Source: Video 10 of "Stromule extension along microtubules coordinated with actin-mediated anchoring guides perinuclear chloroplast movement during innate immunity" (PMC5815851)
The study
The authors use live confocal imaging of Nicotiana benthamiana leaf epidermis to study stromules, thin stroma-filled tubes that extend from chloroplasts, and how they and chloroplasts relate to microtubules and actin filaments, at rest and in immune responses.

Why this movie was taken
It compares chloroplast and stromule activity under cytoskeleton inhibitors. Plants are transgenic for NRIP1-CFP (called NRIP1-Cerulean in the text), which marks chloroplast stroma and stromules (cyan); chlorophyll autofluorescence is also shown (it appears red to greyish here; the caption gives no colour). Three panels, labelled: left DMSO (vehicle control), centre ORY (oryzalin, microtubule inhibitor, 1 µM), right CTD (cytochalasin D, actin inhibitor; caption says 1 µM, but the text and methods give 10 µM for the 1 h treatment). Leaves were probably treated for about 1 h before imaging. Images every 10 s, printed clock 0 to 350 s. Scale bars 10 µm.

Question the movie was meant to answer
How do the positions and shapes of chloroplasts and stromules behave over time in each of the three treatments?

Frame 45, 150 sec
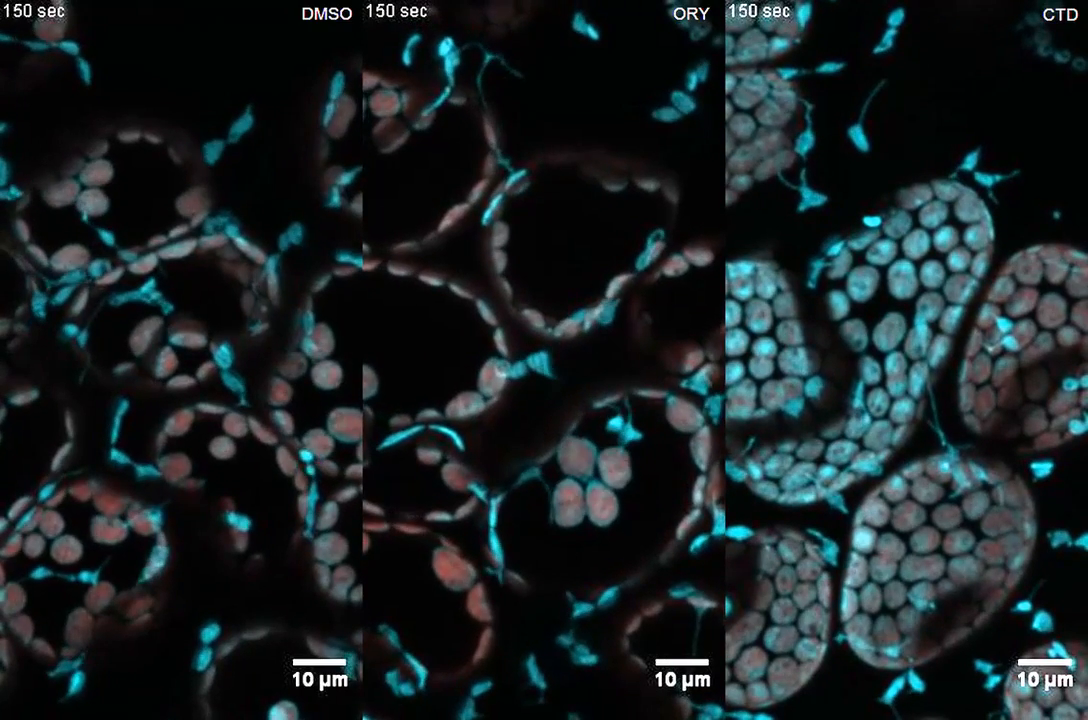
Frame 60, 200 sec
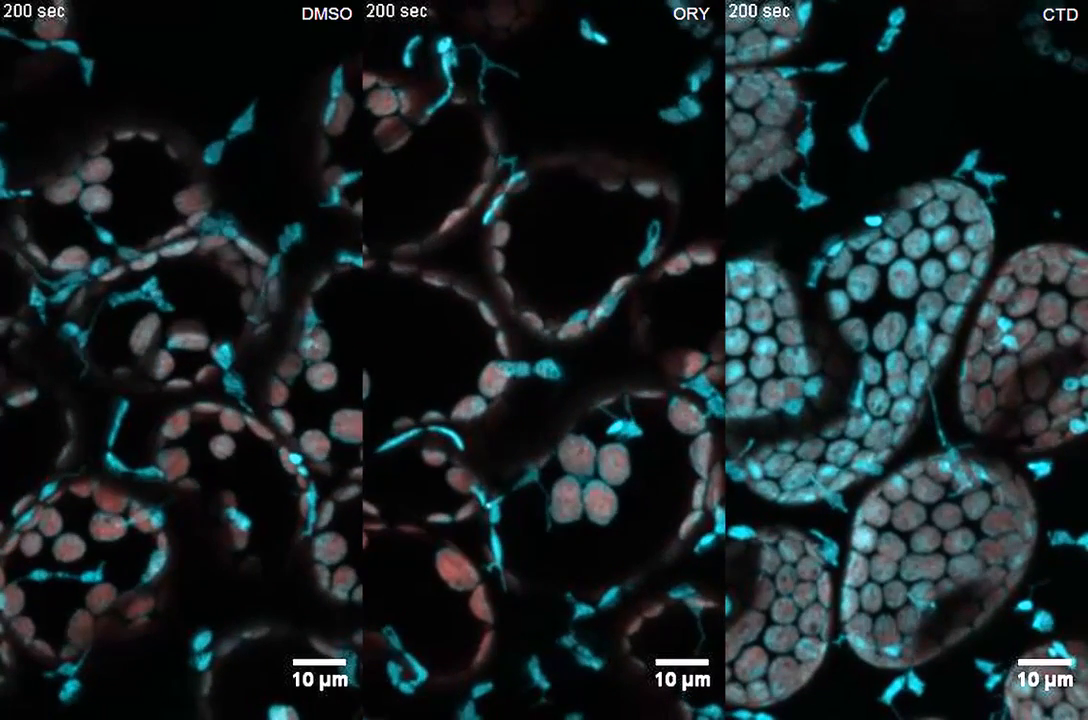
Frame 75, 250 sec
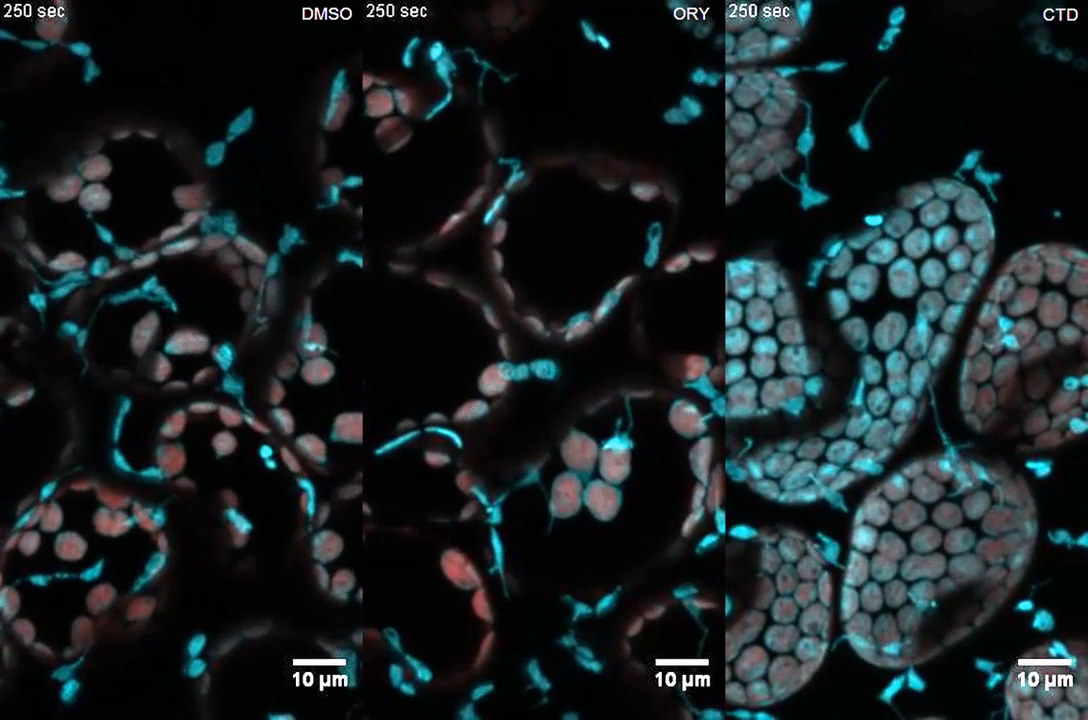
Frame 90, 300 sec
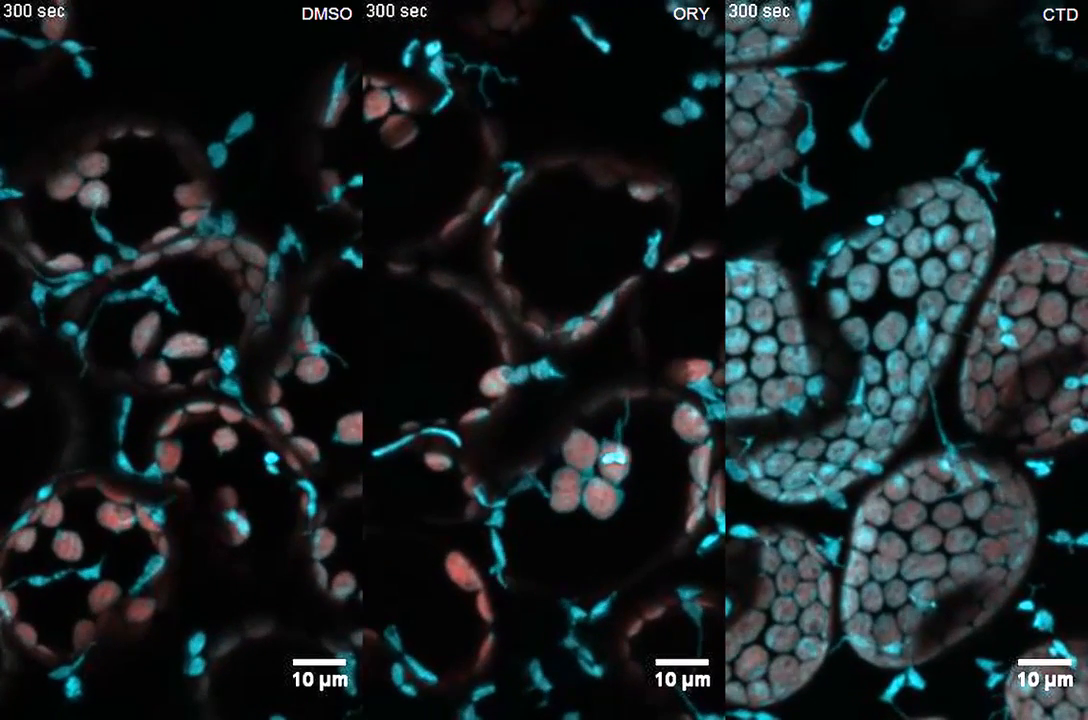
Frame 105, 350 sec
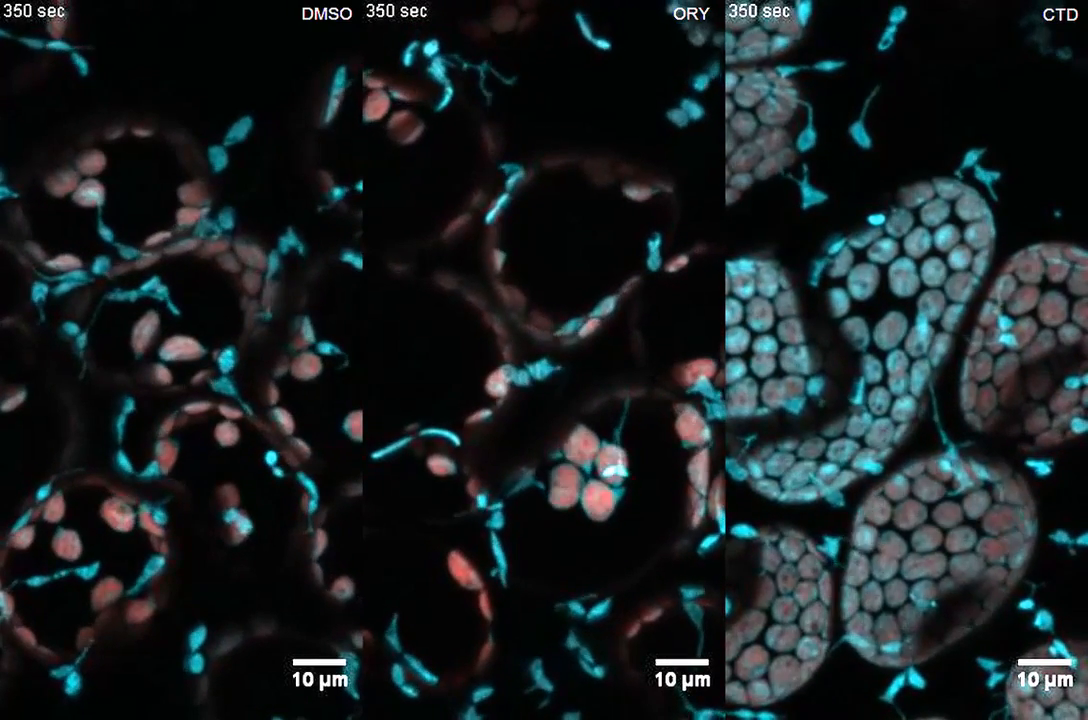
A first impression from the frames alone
A stromule lengthened by its travelling body while the far end stays in place. Seen: the body moves inward onto a mesophyll chloroplast while one tubule keeps its far end near the same point on the cell edge. That tubule lengthens to roughly 12 µm by the earlier notes, and a second tie lets go at about 230 to 240 s. Established: stromules are usually described as extending at the tip, and tips can contact ER or actin. Inference: tip anchoring plus body transport would be a second way to make a long stromule, with no tip growth along a microtubule. The body does not spring back, so tubule tension must be small or balanced by motors.

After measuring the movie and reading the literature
Plastid moves off, drawing out its thin tubule
In one plastid of an oryzalin-treated leaf, the body moved about 8 to 9 µm while the visible far end of its thin tubule stayed within about 1 µm, so the visible tubule grew longer because its body left and not because its visible tip advanced.

A stromule can lengthen because its tip goes out or because its chloroplast body goes away. The source paper concentrates on the first. One plastid in the oryzalin panel shows the second, as far as one focal view can tell: one event, no clean repeat in four other movies and no second case in enlarged parts of this one.

What cannot be tested comes first. There is no z-stack and no marker for actin, ER, microtubules or membrane, so neither the anchor nor the drive is seen. Focus also changes: rim chloroplasts fade through the movie, and the tubule's visible end sits on that rim.

What is seen is clear. A star-shaped plastid starts with arms reaching the rim of a mesophyll cell profile. From about 190 s its body moves inward by 8.6 µm. The visible end of the remaining tubule shows no net advance; by the stricter measure it moves up to about 1 µm toward the body and returns. End-to-body distance rises from 5.3 to 13.9 µm. A bright spot on the distal tubule shifts 0.6-0.8 µm toward the body and never outward, which speaks against unseen tip growth dragging that segment along. Lateral drift is mostly earlier, and the nearby chloroplast cluster moves the opposite way.

A second tie lets go between 230 and 240 s, when the body takes a larger step. Similar steps follow later without any release, so I do not conclude that the tie was braking the body. Nor does the lack of spring-back show that tension is small.

My explanation, at 0.6, is a stromule held at or beyond its visible end and drawn out while something else moves the body. Actin could do both, since it survives 1 µM oryzalin while microtubules are only partly lost, but that is inference. A hidden leading stromule over the mesophyll chloroplast could be the drive.

The paper reports actin anchoring and bodies moving toward their stromules. This body moves nearly opposite to its remaining tubule, an exception the passages read do not discuss. Erickson and colleagues already showed stromules pulled out when an anchored tip and plastid separate, with the nucleus moving. What remains new is the reversed geometry, body moving and end fixed, in one plastid. It is a modest new case of a known kind.

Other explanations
(1) The end is where the tubule leaves the focal plane, and the real tip slides or grows out of sight. For: end sits on the rim, rim fades with focus change, early tubules ended on the same rim. Against: the distal spot shows no outward motion. About 0.25. Body-driven lengthening of the visible part would still stand.
(2) Growth of the tubule from its base pushes the body away. For: same geometry expected. Against: the tubule is thin and partly bent, unlike a strut. No force test. About 0.1.
(3) Specimen drift or carriage by the mesophyll cluster. Against: rim lateral position stable after 200 s, cluster moved the other way. Under 0.05. Depth movement of the body is not measured, so true lengths are uncertain.
Separate question, the drive: (4) a hidden leading stromule pulls the body, as in the paper's stromule-directed movement. For: an arm points toward the chloroplast at 80-100 s. Against: none is resolved after 240 s, but overlap with a mesophyll chloroplast would hide it. About 0.25, compatible with the best explanation.

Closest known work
PMC5498514 (Erickson 2017; opened), nearest: stromule tips anchored at or near the nucleus, stromules 'pulled out' when plastid and nucleus separate, described as independent movement of both; stationary plastids in its Figure 8A, D. Same: lengthening by separation of a held end and the body. Differs: there the anchor (nucleus) moves; here the visible end is static, no nucleus is seen, the body moves, oryzalin is present. What is left as new is only that geometry, in one event.
PMC10726010 (passages opened): stromule pulled outward through ER contact and retracting when contact breaks.
PMC5995270 (passages opened): envelope tubules drawn out and retracted; no body-retreat case in what I saw.
PMC5815851 (source): actin anchoring, opposite body direction.
Gunning 2005 ('tensioning, anchoring' in its title, seen in a reference list) not opened; may already describe this.

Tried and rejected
Whole-mask body centroid failed after 260 s; replaced by brightest-blue centroid, which also jumps sideways late. Fixed-window kymograph mixed in rim chloroplasts; replaced by ridge-following. Threshold tip tracking in Video 8 jumped between fragments and was not counted. 'Released tie was a loaded brake' dropped as a conclusion after a check. 'Fixed within 0.6 µm' relaxed to about 1 µm. Tubule thinning as a tension gauge not attempted (pseudo-colour, saturation, bleaching).

